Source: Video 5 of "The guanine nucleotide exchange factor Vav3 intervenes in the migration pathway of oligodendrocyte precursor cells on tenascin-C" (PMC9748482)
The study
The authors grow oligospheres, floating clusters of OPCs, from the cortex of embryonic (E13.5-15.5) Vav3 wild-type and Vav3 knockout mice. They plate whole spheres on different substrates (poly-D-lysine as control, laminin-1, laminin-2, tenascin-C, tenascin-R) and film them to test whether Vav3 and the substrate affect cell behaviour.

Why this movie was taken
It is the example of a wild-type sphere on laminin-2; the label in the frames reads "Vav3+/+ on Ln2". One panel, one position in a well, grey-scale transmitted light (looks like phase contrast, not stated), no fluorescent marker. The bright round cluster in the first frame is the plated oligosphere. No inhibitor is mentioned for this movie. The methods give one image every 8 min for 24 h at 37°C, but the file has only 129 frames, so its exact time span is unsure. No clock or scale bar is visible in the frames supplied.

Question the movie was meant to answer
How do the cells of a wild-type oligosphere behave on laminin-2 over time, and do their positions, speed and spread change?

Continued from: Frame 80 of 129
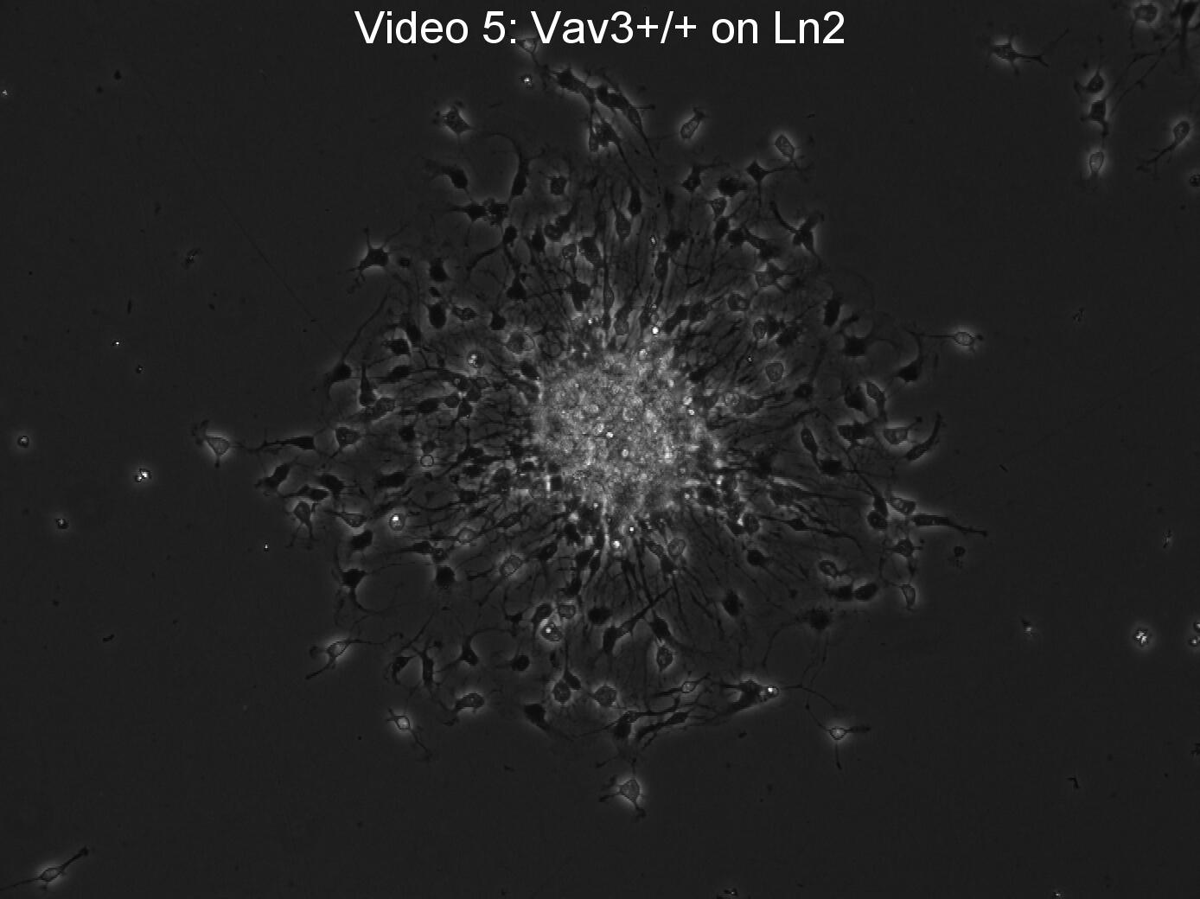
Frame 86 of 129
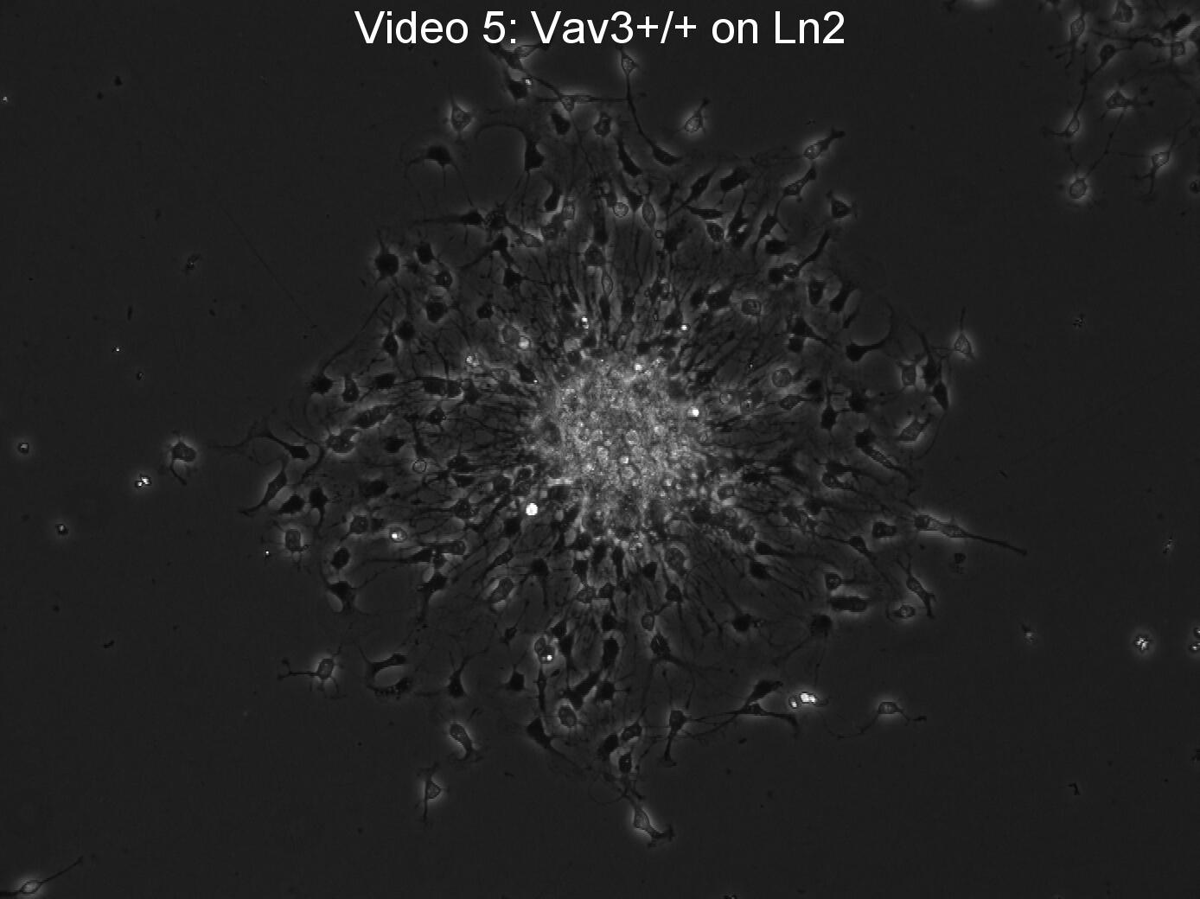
Dispersal now runs alongside cell turnover. In the lower corona, one precursor rounded up, split into two bright halves and was replaced at once by two dark, flattened cells, so it divided. At the core's lower margin, another cell brightened, condensed into a smooth sphere and stayed that way while drifting slightly outward, which fits death or loss of adhesion better than mitosis. A cell at the lower edge that carried a bright body ended as a cluster of bright bodies; dying or dividing with debris attached are both possible.

The rounded cell with an internal bright body has moved outward with it, pressed against a second cell. Carried or engulfed debris remains possible, but so does its own death.

The front gained only slightly. Its lower-edge row has broken up, so that alignment was transient, and several outliers there moved farther out. Upper cells separated but stay linked by long processes. A flank cell lengthened its leading process more than it moved its body, while the core kept about the same width.

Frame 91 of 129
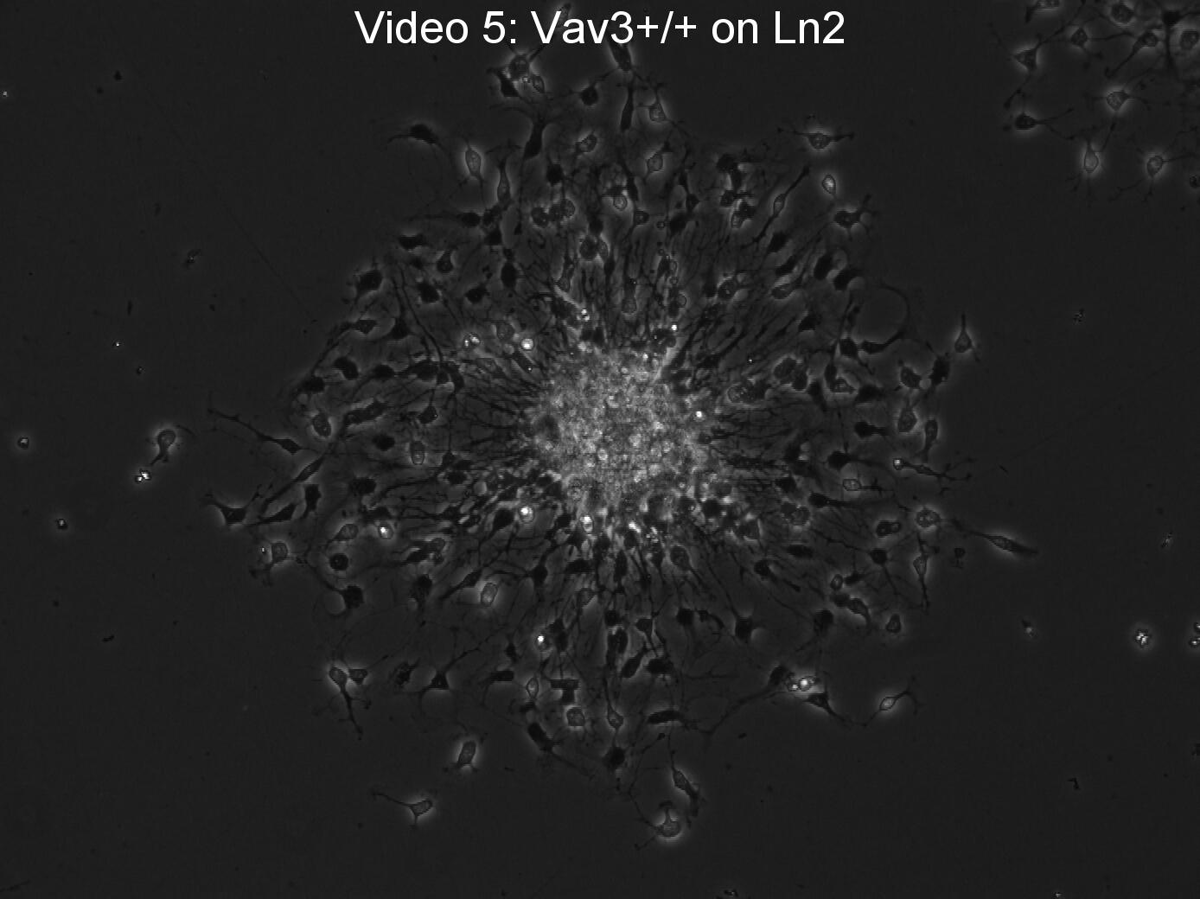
The flank outlier now completes a migration step. Its body moved up along the leading process it had lengthened earlier, while the tip advanced far less, leaving the cell shorter in front and longer behind. That order fits a process that anchors on laminin before actomyosin contraction brings the nucleus and body forward. Elsewhere individuals still drive expansion: cells on the opposite flank and below the sphere moved out modestly, but the overall front barely shifted. The long processes joining the upper cells are gone, so those links were temporary.

The core keeps about the same width, yet its lower margin breaks further into separate small bright and dark bodies. A tapered bundle also draws out from its upper edge, perhaps cells or processes under traction.

The smooth bright sphere beside the core became irregular, then shrank to a small bright body without visibly splitting, favouring death with condensation over division. The cell that flared beside debris at the lower edge took the same course, shrinking to one condensed bright body without daughters, and the two bodies now lie against neighbouring cells. In the lower corona, the cell pressed against the bright-bodied one left, and the remaining round body paled and shrank, which favours death there too.

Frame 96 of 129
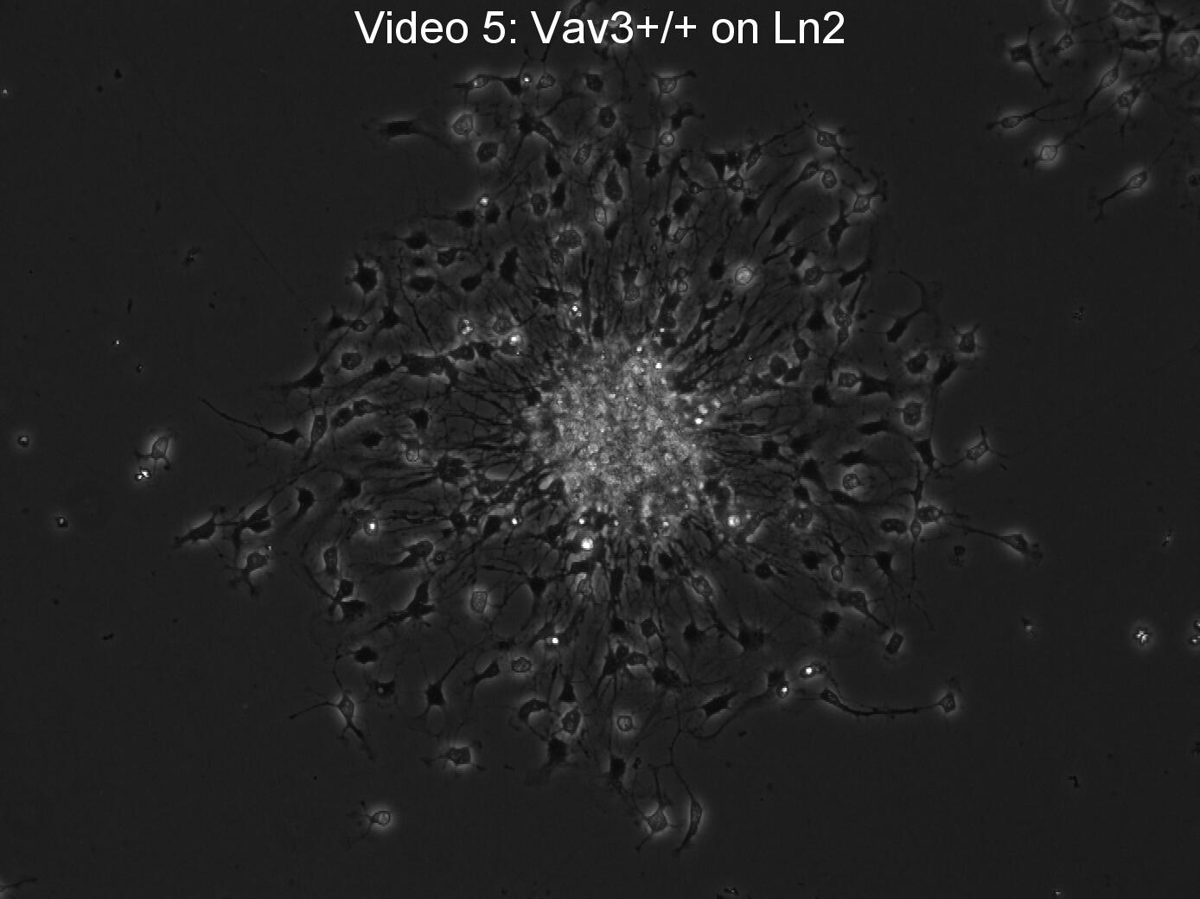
The sphere's expansion still depends on single precursors taking steps at different times, while the core keeps about the same width. On one flank, a cell body moved out to roughly where its branched processes had been probing and stopped there with several processes extended, as if choosing a new front. Below the sphere, one cell slid outward trailing a long process, and the farthest lower outlier also gained ground while its neighbour hovered. Another outlier moved away from the lower edge but remains joined to a cell there by a long process, which could belong to either.

The tapered bundle at the core's upper edge soon disappeared, so it was transient, perhaps cells relaxing back or leaving.

At the core's lower margin, a second cell abruptly became a smooth bright sphere and stayed unsplit, favouring death or detachment over mitosis. The bright cluster at the lower edge separated into two bodies beside different cells, supporting debris moved by cells. A corona cell has just rounded up; its fate is undecided.

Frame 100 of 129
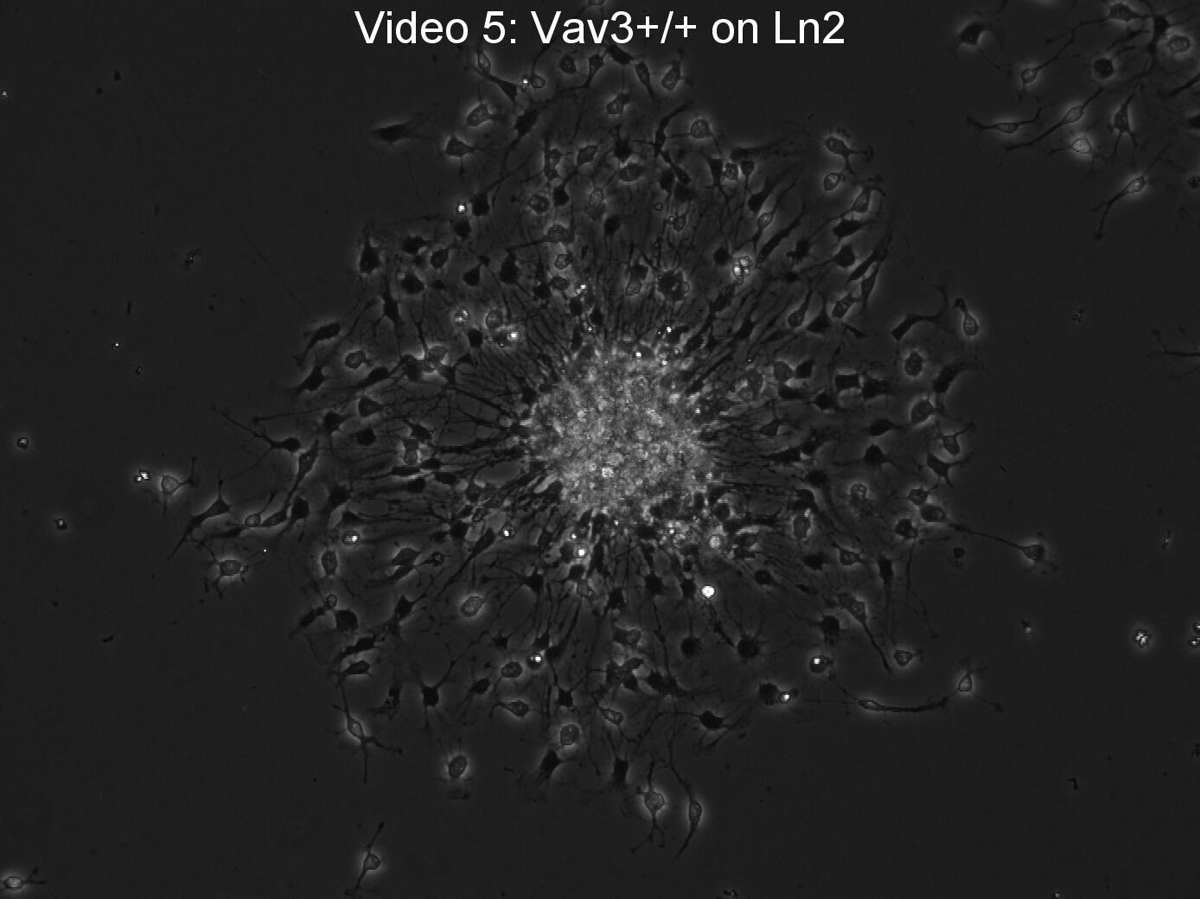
Cell turnover is now the clearest change: the corona cell left undecided in the last note first swelled into a smooth bright sphere, then broke into several small bright bodies, without two daughters flattening out. This favours death by fragmentation over division. The second bright sphere at the core's lower margin shrank to a small bright body, following the same course as the first and again favouring death. Another precursor in the lower corona has rounded up and become very bright; it could be dividing, detaching or dying.

Migration continues cell by cell, with little change in the overall front or core width. The farthest outlier below the sphere moved farther out, then slowed as it stretched from a rounded to a bipolar shape. The long link to the outlier near the lower edge now has a thicker, dark stretch, so a second, elongated cell is probably part of it. On one flank, a long leading process shortened while its body stayed put, a failed extension rather than a step. New cells entering at the field's edges probably come from other spheres.

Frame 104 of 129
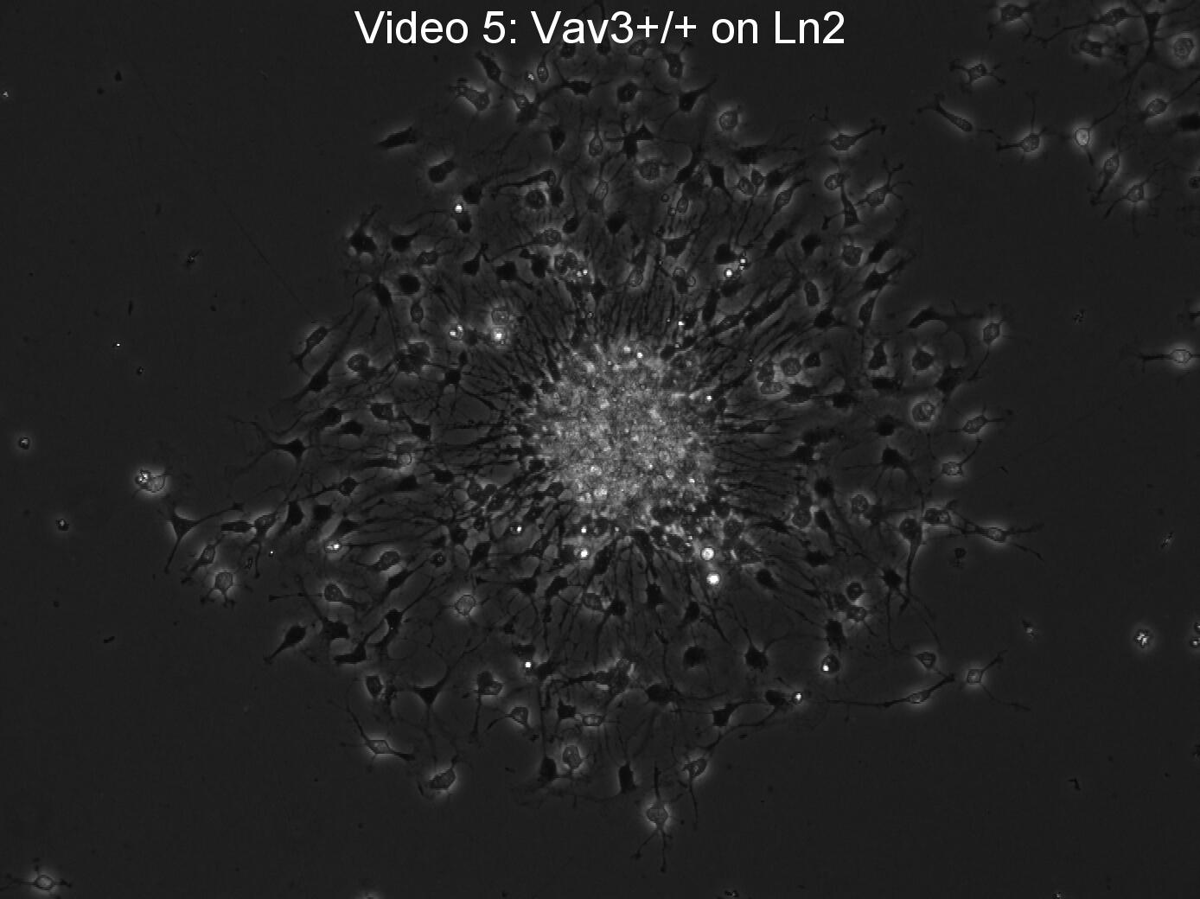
The precursors still move as individuals with little net expansion, and the core keeps its width. The farthest outlier below the sphere ran out of the field, whereas one of the pair at the lower rim drew back to the edge late on. The link to the outlier near the lower edge now resolves into an elongated cell with its own trailing process, confirming a second migrating cell there.

On one flank, an outlier moved outward onto debris that has not shifted, and its rounded body now overlaps the bright bodies. It may be engulfing them: in other work, oligodendrocyte precursors engulf synaptic material in mouse cortex (PMC9534756), though overlap alone would look similar.

The very bright cell left undecided earlier has neither split nor flattened, so death or detachment is now likelier than division. Another smooth cell beside the core has brightened the same way. Fragments of the earlier broken-up cell have dwindled to a few small bodies, consistent with death and perhaps clearance.

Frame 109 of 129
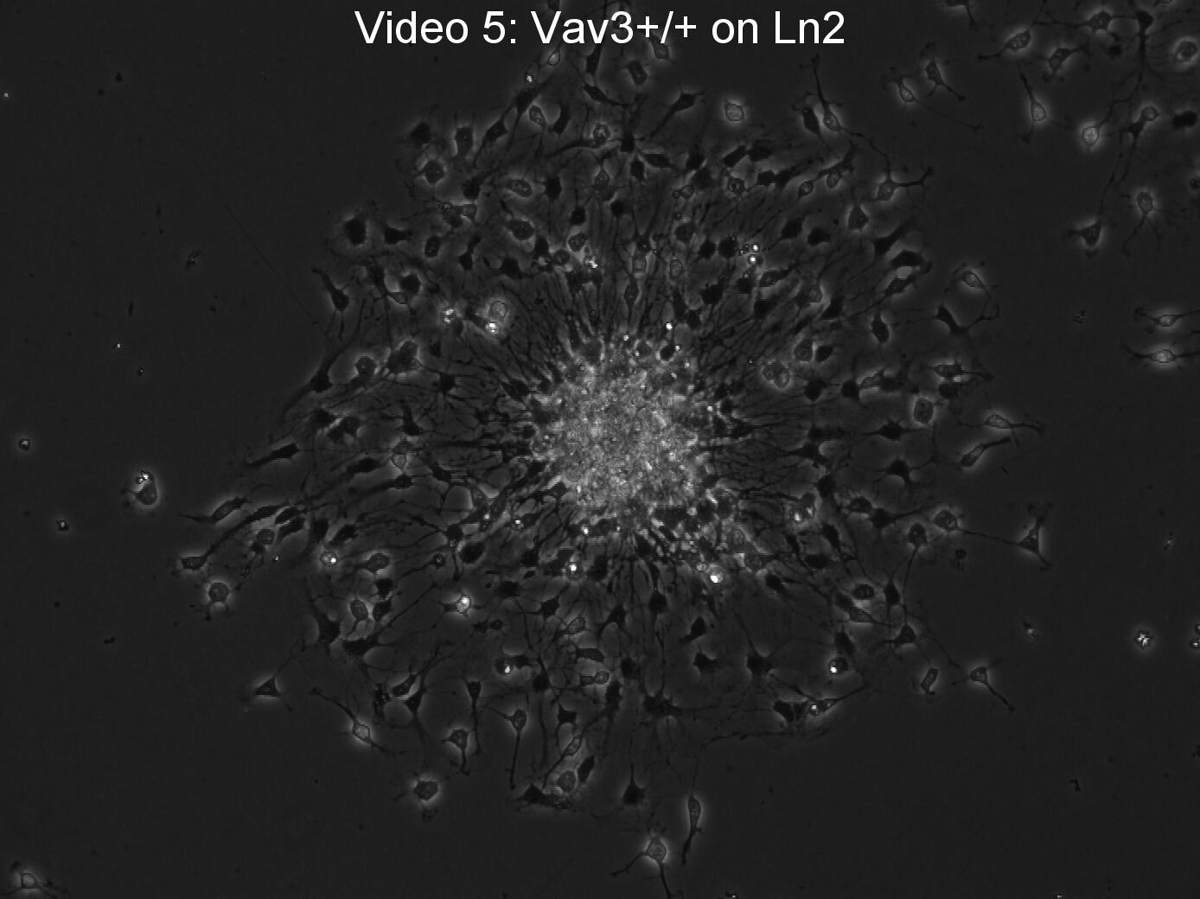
Division and death are both visible among the precursors. In the upper corona, one cell rounded into a bright sphere, resolved into two bright bodies, then lost them without leaving fragments, and this quick sequence makes mitosis likely. At the core's lower margin, one of the two smooth bright spheres lost its brightness among small bodies without a visible split, while the other shrank and became irregular. Both look more like death, although re-adhesion of the first is possible. A precursor in the lower corona has just brightened, so its fate is open.

Individual cells keep extending the sparse edge while the core keeps its width. Below the sphere, one outlier advanced and another stretched into a bipolar shape. On the flank, a cell moved out but stayed linked to the corona by a long process, whereas the long bridge near the lower edge is gone.

The debris touched by the opposite flank's outlier stayed almost in place as the cell body shifted beside it, weakening my suggestion of engulfment.

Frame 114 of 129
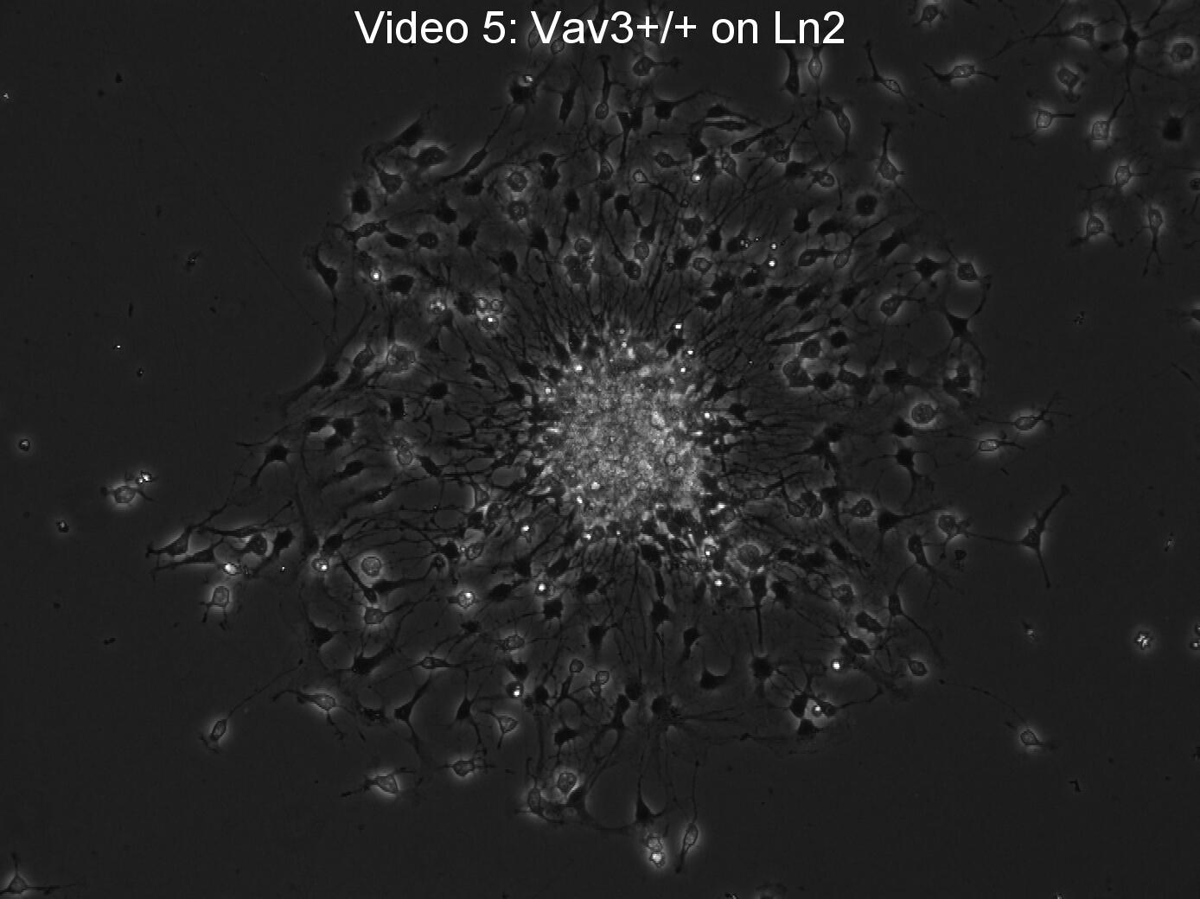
The precursors are still leaving one by one, and some divide at the edge while the core keeps its width. Below the sphere, two outliers on opposite sides moved out with thin trailing processes. One advanced fairly steadily; the other hovered, then made most of its step at the end, probably when its rear adhesions released.

In the upper corona, a precursor rounded into a bright sphere, resolved into two bodies and was quickly replaced by two flattened cells lying side by side, so it divided. The farthest outlier below the sphere also rounded up and has just resolved into two adjoining bodies, one much brighter, so division is likely. A flank corona cell, beside a neighbour already holding a condensed bright body, brightened and then became two rounded bodies; its fate is undecided. Farther out on that flank, an elongated precursor flared bright and contracted without splitting, which favours death. The lower-corona cell left open earlier stays compact and bright without a visible pair, making division less likely.

The opposite flank's outlier has moved its body off the debris, which stayed behind. That argues further against my suggestion that the cell had engulfed it.

